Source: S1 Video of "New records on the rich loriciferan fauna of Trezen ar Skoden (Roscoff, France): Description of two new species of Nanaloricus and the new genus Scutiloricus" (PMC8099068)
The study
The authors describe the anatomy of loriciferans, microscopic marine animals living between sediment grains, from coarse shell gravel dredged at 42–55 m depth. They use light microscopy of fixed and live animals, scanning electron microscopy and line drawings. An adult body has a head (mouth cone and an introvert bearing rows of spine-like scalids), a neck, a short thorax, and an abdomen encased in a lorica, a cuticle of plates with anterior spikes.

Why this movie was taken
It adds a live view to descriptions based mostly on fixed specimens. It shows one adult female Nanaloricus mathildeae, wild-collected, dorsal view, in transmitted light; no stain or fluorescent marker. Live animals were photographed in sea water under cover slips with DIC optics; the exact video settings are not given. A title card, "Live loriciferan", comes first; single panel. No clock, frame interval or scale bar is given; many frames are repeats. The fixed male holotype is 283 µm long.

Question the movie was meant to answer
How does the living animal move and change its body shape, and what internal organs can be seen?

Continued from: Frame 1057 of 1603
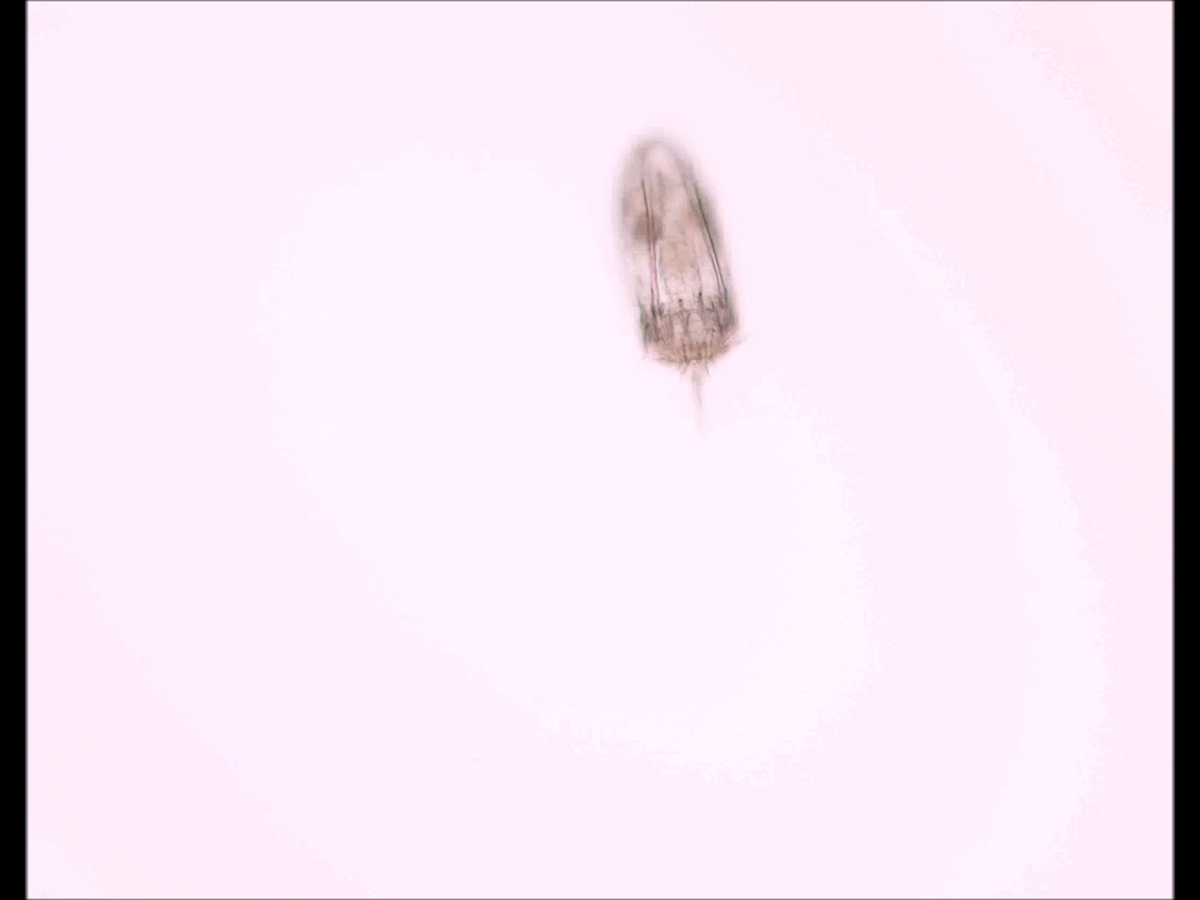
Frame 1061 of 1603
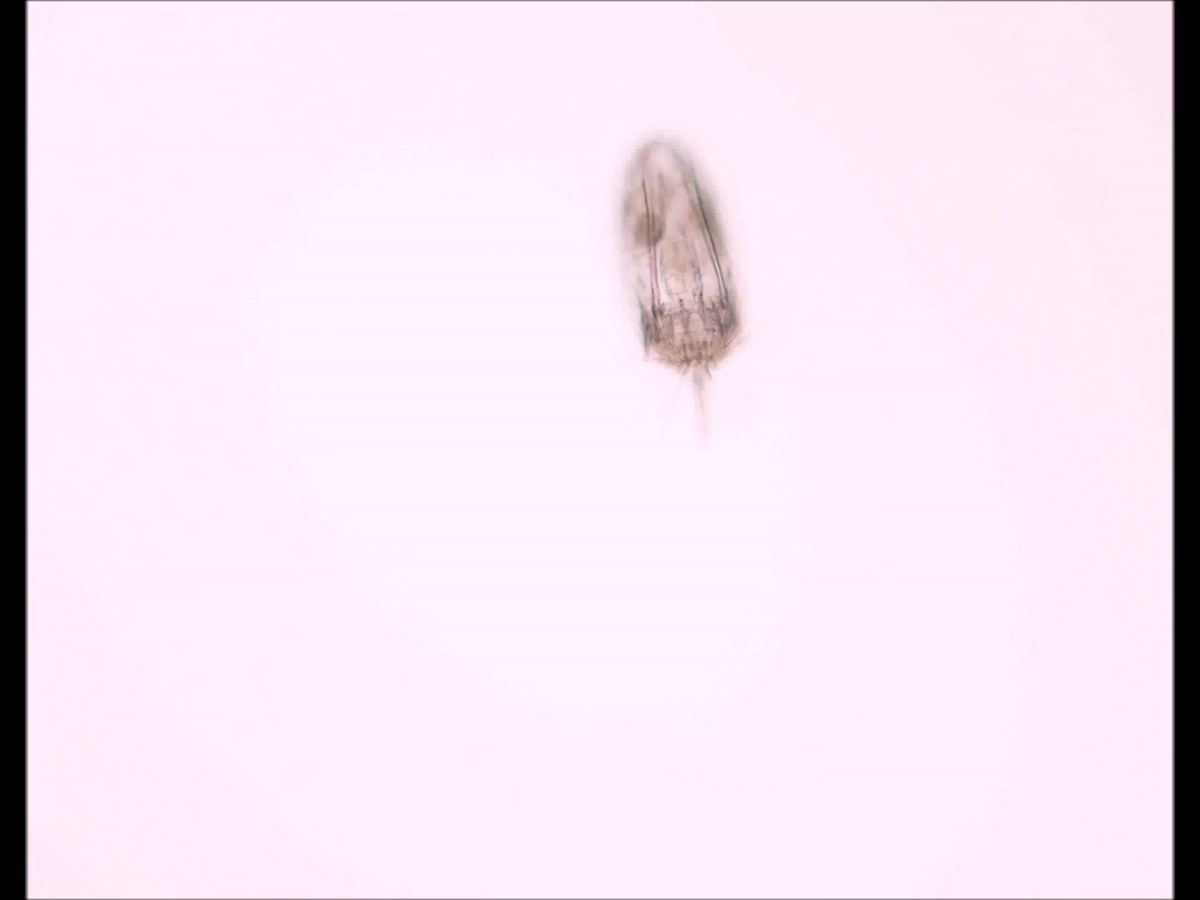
The female holds her head out with no visible eversion or retraction: the mouth cone still projects from the low introvert dome, and the lorica spikes and rear of the abdomen keep almost the same places. Whatever keeps the introvert out, probably fluid pressure with relaxed retractors, has not visibly changed. The cone tip shows slightly farther forward, but its faint end is easier to see now, so this is not good evidence that she extended it.

Very fine, hair-like scalids now show faintly on both sides of the cone, splayed forward and outward. That matches the spread seen in earlier everted phases. They were probably there before and have only become visible as the picture clears.

The dark lateral body looks rounder and crisper beside the lorica ridge, and a granular midline core lies between two faint lengthwise lines. That core could be pharyngeal bulb or front midgut; no pumping is seen.

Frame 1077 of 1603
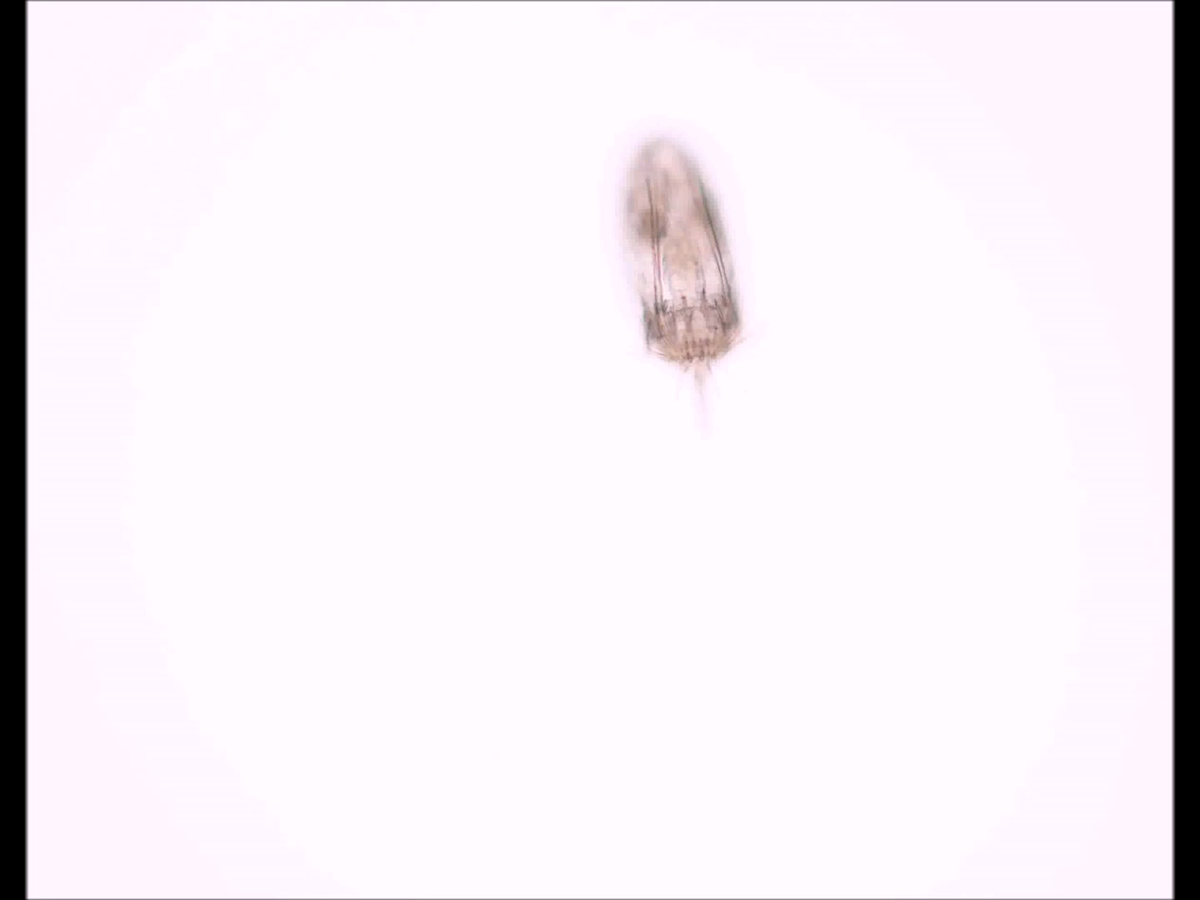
The female still holds her introvert everted and her mouth cone out, with no net retraction, turning or displacement. Keeping the same length and heading tells us little about muscle effort, and repeated footage could add to the apparent stillness.

Her long scalids stay deployed for at least part of this interval: under briefly dimmer light they form a clear fan of fine, nearly straight hairs around the cone, with others angled outward at one flank. They vanish again as the image brightens while the body keeps its posture, so glare is a better explanation than folding. The short fringe I described when the picture returned was probably just their more visible bases. Such a spread could widen the area for sensing or gripping, but no stroke shows.

Short, peg-like structures now lie on the introvert dome ahead of the upright bars. They are probably scalid bases, which makes neck plates or the lorica's front rim likelier for the bars. The dark lateral body has softened without moving.

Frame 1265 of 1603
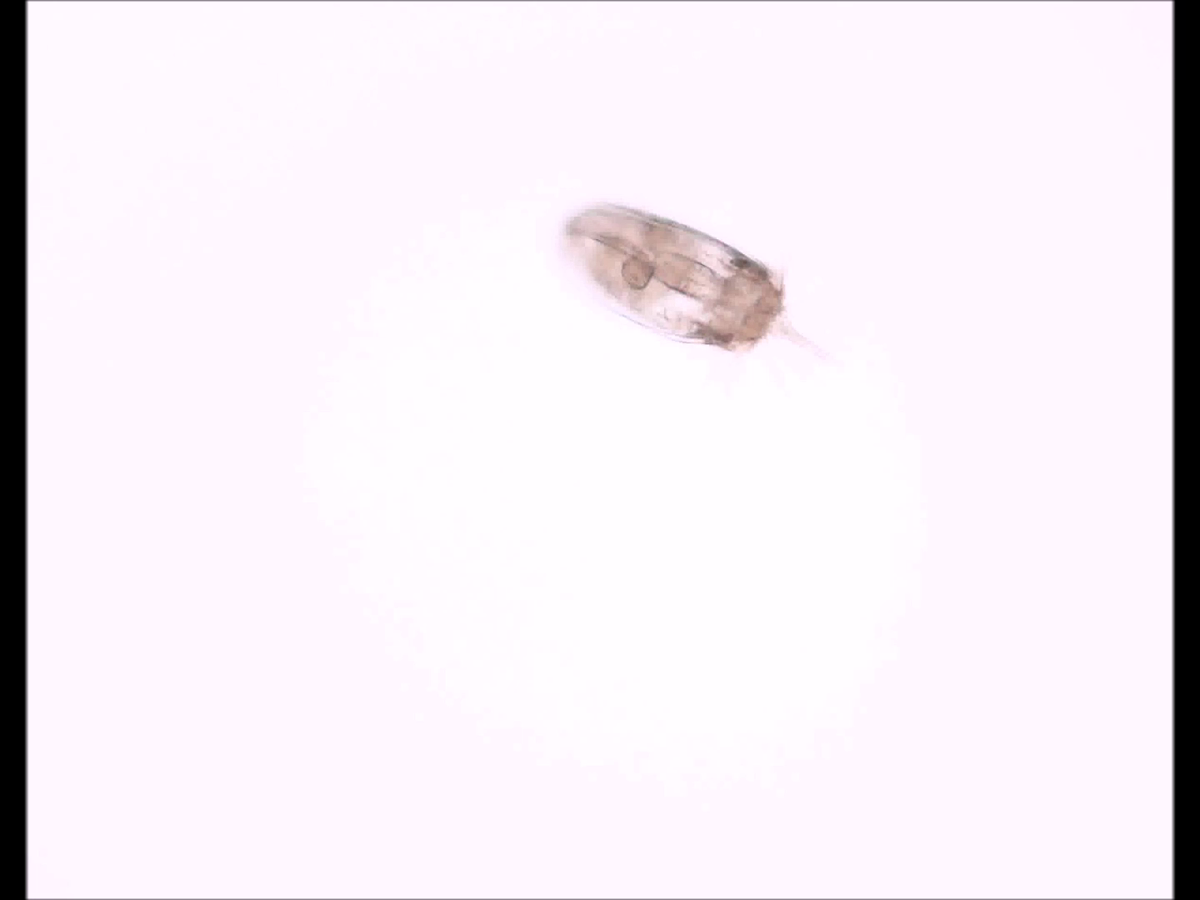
The female makes one straight jump, holds still with her head out for a long time, then makes a second head cycle that turns her by about 40°. The first begins with a retraction into a scalid bundle; the dome and mouth cone then push out and she ends nearly half a lorica length forward with almost no change of heading. Through the long everted phase she hardly moves, apart from a small sideways shift without change of posture that is probably stage motion. Then the introvert folds in again, and the scalid bundle tilts toward one side. She everts toward that same side, her head sweeping a wide arc while her rear moves little, and slower turning brings the total to about 55°. Bending the front end during the cycle may therefore help to steer, with asymmetric scalid pushing as another possibility; no stroke is resolved.

She has also rolled, with some change of focus: the bars and ridges give way to internal organs. The crisp round body lies nearer the midline but about as far from the rear tip as before, probably the same fixed abdominal organ. An elongated, dark-edged structure runs forward from beside it, possibly pharyngeal bulb or gut.

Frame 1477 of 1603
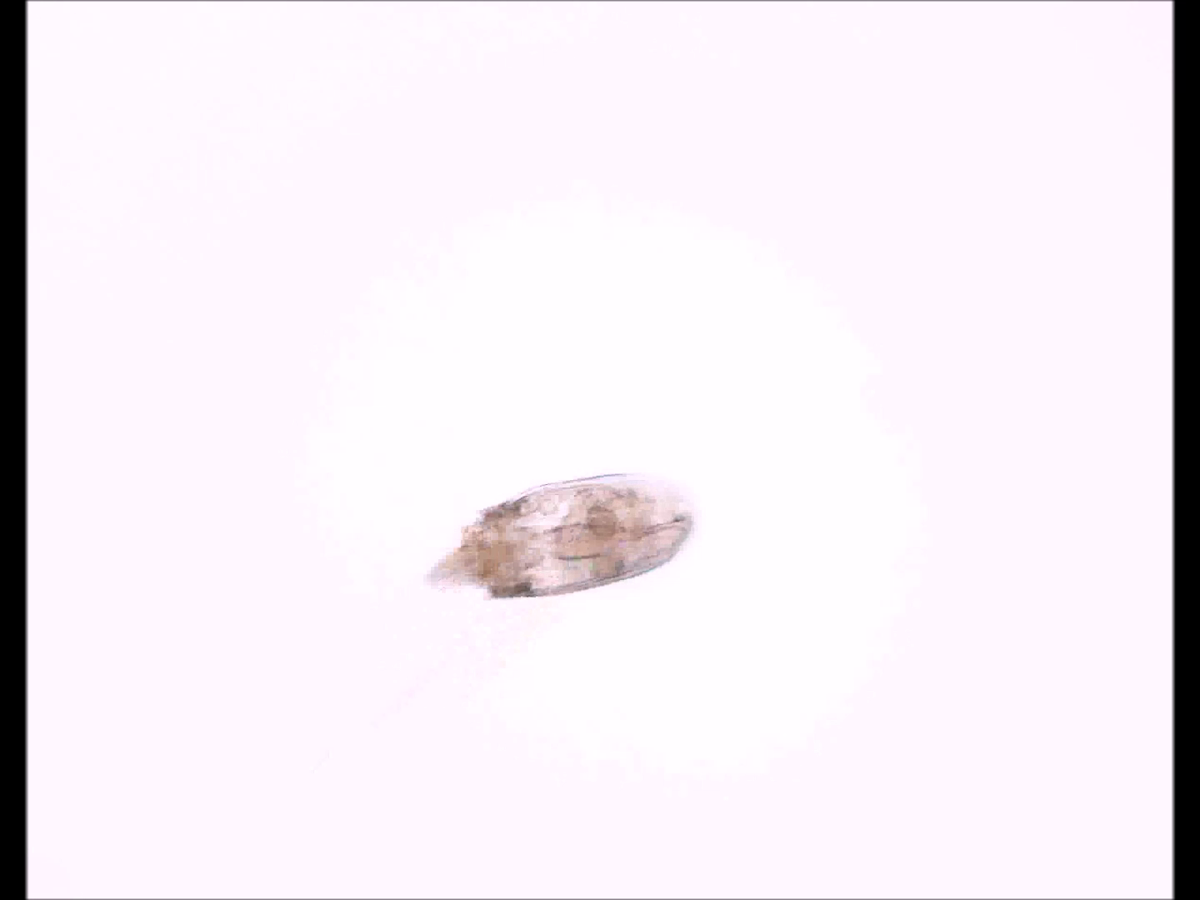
The female keeps turning the same way, through more than 200°, and does so by repeated head cycles. She makes four complete ones, each with a retraction into a scalid bundle about half a lorica length back and then an eversion that swings her about 30-45°; between them, with the cone out, she turns only another 10-20°. She then retracts a fifth time. Turning is thus tied to the head cycle. Only about 10° of each step has appeared when the head is withdrawn, and most comes with eversion, as if the opening scalids push harder on one side. In several first views after eversion the mouth cone is bent toward the turning side, and later, while she holds still, slightly away from it, so bending of the front end may help to steer; no stroke is resolved. Between two cycles she shifts more than a lorica length with posture and heading unchanged, probably recentring.

By the end, scalids bundle into a pointed tuft and the lorica sits about a third of its length back. She also rolls during the turn, showing a club-shaped midline organ flanked by clear spaces, probably fluid-filled body cavity. An outlined oval that lay ahead of the crisp round body in everted views now lies beside it, strengthening the case for a pharyngeal bulb pulled back with the head, as proposed for *Nanaloricus* from its muscles (PMC3637080).

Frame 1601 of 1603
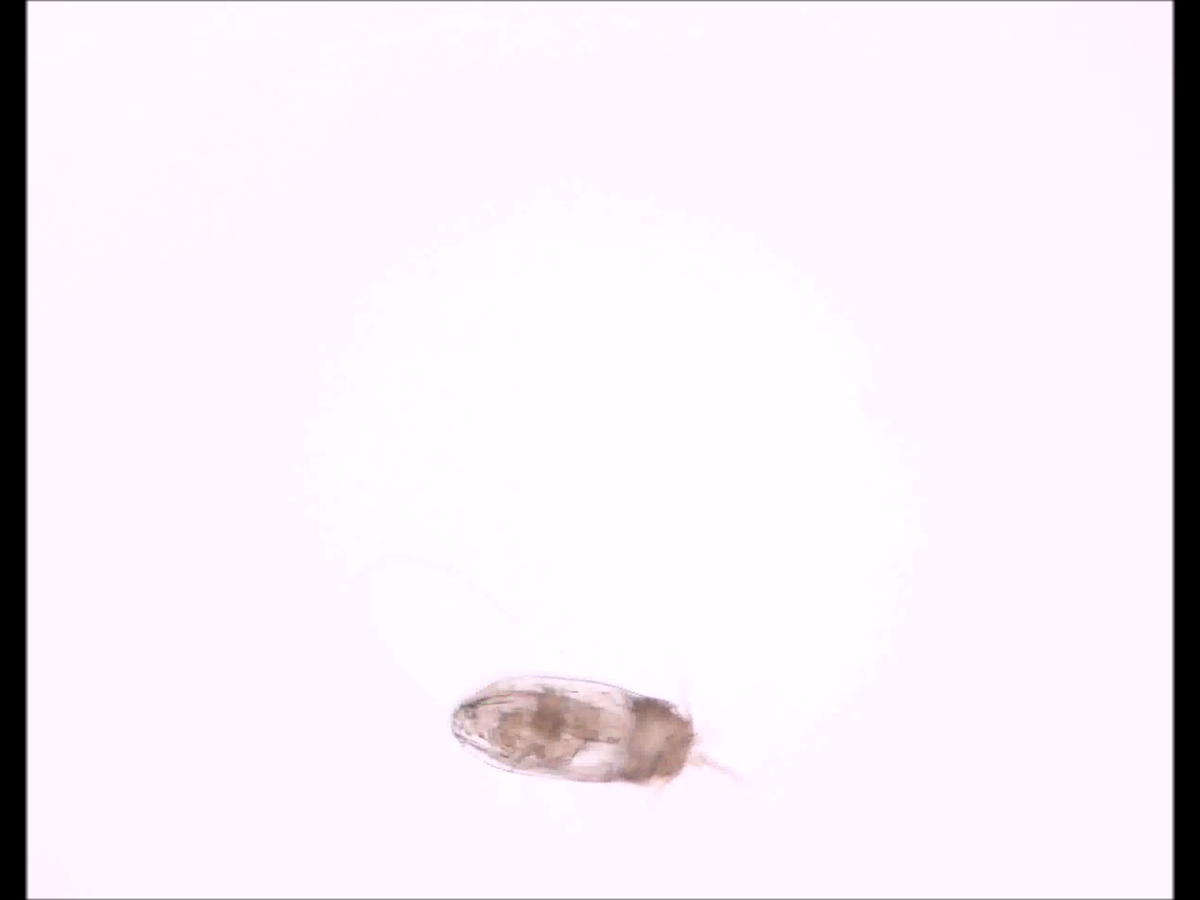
The female everts her head, makes one more clear head cycle and probably a partial one, and turns another 160° or so the same way. The scalid bundle of the last note opens into an extended cone as she swings about 40°. She then withdraws into a bundle for a few views and everts with a swing of nearly 60°, her largest step in this series of turns. The final swing, about 20°, follows a view in which the introvert looks flatter and scalids reach forward, probably the start of another retraction. Her path curves with her heading, so jumping and steering by the head cycle explain this better than drift, though no scalid stroke is resolved.

The cone first points into the turn or straight ahead on eversion, then bends up to about 30° away from the turning side and stays bent while she hardly moves. Water drag alone does not explain a bend held at rest, so active bending or a flexible cone resting against the glass is likelier.

Partway she looks narrower, so she probably rolls. As the head emerges, the outlined oval lies mostly ahead of the round body again, matching a pharyngeal bulb carried with the head. Later a granular column runs forward from that body past a clear space, probably gut with body cavity alongside. Whether the round bodies are ovaries or glands stays unresolved, and no pumping is seen.

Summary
This female *Nanaloricus mathildeae* combines a stiff lorica with a soft, reversible head, and she moves by cycling that head in and out. From other work, longitudinal retractors probably pull the introvert in, transverse abdominal muscles may raise pressure to push it out, and nanaloricids move backward as the head retracts and jump forward as it extends (PMC3637080). Muscles and pressure are not visible here. No clock is given, so times are frame numbers.

She emerges with her mouth cone out (109–125), retracts into a scalid bundle (133–137) and everts by 141. At least 27 retractions can be seen in all: four between 149 and 337, five between 337 and 537, four more by 761, three by 949, two by 1049, two by 1265, five by 1477 and one by 1601, with a probable partial one near the end. In the first she shortens by about 10%. Wherever her rear can be followed, retraction moves the lorica back, typically by half its length, and eversion moves it forward, typically by about 0.7 of its length. Most cycles therefore gain ground. Heading also changes mainly at eversion. She turns almost 170° by 337, nearly a right angle from 761 to 949, and more than 350° from 1265 to 1601. Long everted pauses (for example 1090–1225) separate the bursts, though repeated frames lengthen them.

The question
The movie largely answers how she moves. The introvert and mouth cone retract and evert while the lorica changes little; its apparent lengthening just after eversion is probably tilt. Backward steps, forward jumps and turns are tied to this cycle. Stage shifts without a head cycle also occur (379–400, 949–994, 1306–1318) and can swing her about 20° and back, but they do not explain steps that repeat with each cycle. The scalids' stroke falls between views, so propulsion by scalids is inferred.

Internal organs are visible but not firmly identified. A midline oval that shifts with the head is probably the pharyngeal bulb (442, 537, 1477). Paired dark bodies (141) could be ovaries, oocytes or glands, and the granular mass (337, 761, 1601) could be midgut or ovary. No pharyngeal pumping or gut movement was resolved.

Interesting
1. Every retraction in which the rear can be followed goes with a rearward step and every eversion with a forward one. The scalids point forward in a bundle when the head is in and splay outward when it is out, so eversion may work as a power stroke. Confidence in the pairing is high; in the stroke, moderate. High-speed imaging with tracer beads on a locked stage would test it.

2. Turning is built from head cycles, about 20–60° per cycle in one constant direction from 1265 to 1601, with slow turning of 10–20° between them. The scalid bundle or the freshly everted cone sometimes leans into the turn (1231, 1324, 1372, 1423), then the cone bends the other way and stays bent at rest. She may steer by bending the front end or by pushing harder with scalids on one side. Confidence is high that turning and cycling are linked, low on the mechanism.

3. The outlined oval lies ahead of the round bodies with the head out and between or beside them after retraction, while those bodies keep their places (439–448, 537, 1477). This suggests the pharyngeal bulb slides through body cavity past anchored organs, as proposed from muscle anatomy (PMC3637080). Confidence is moderate, because roll and focus also change. Focal stacks through a cycle, plus muscle and nuclear staining after fixation in both postures, would test it.

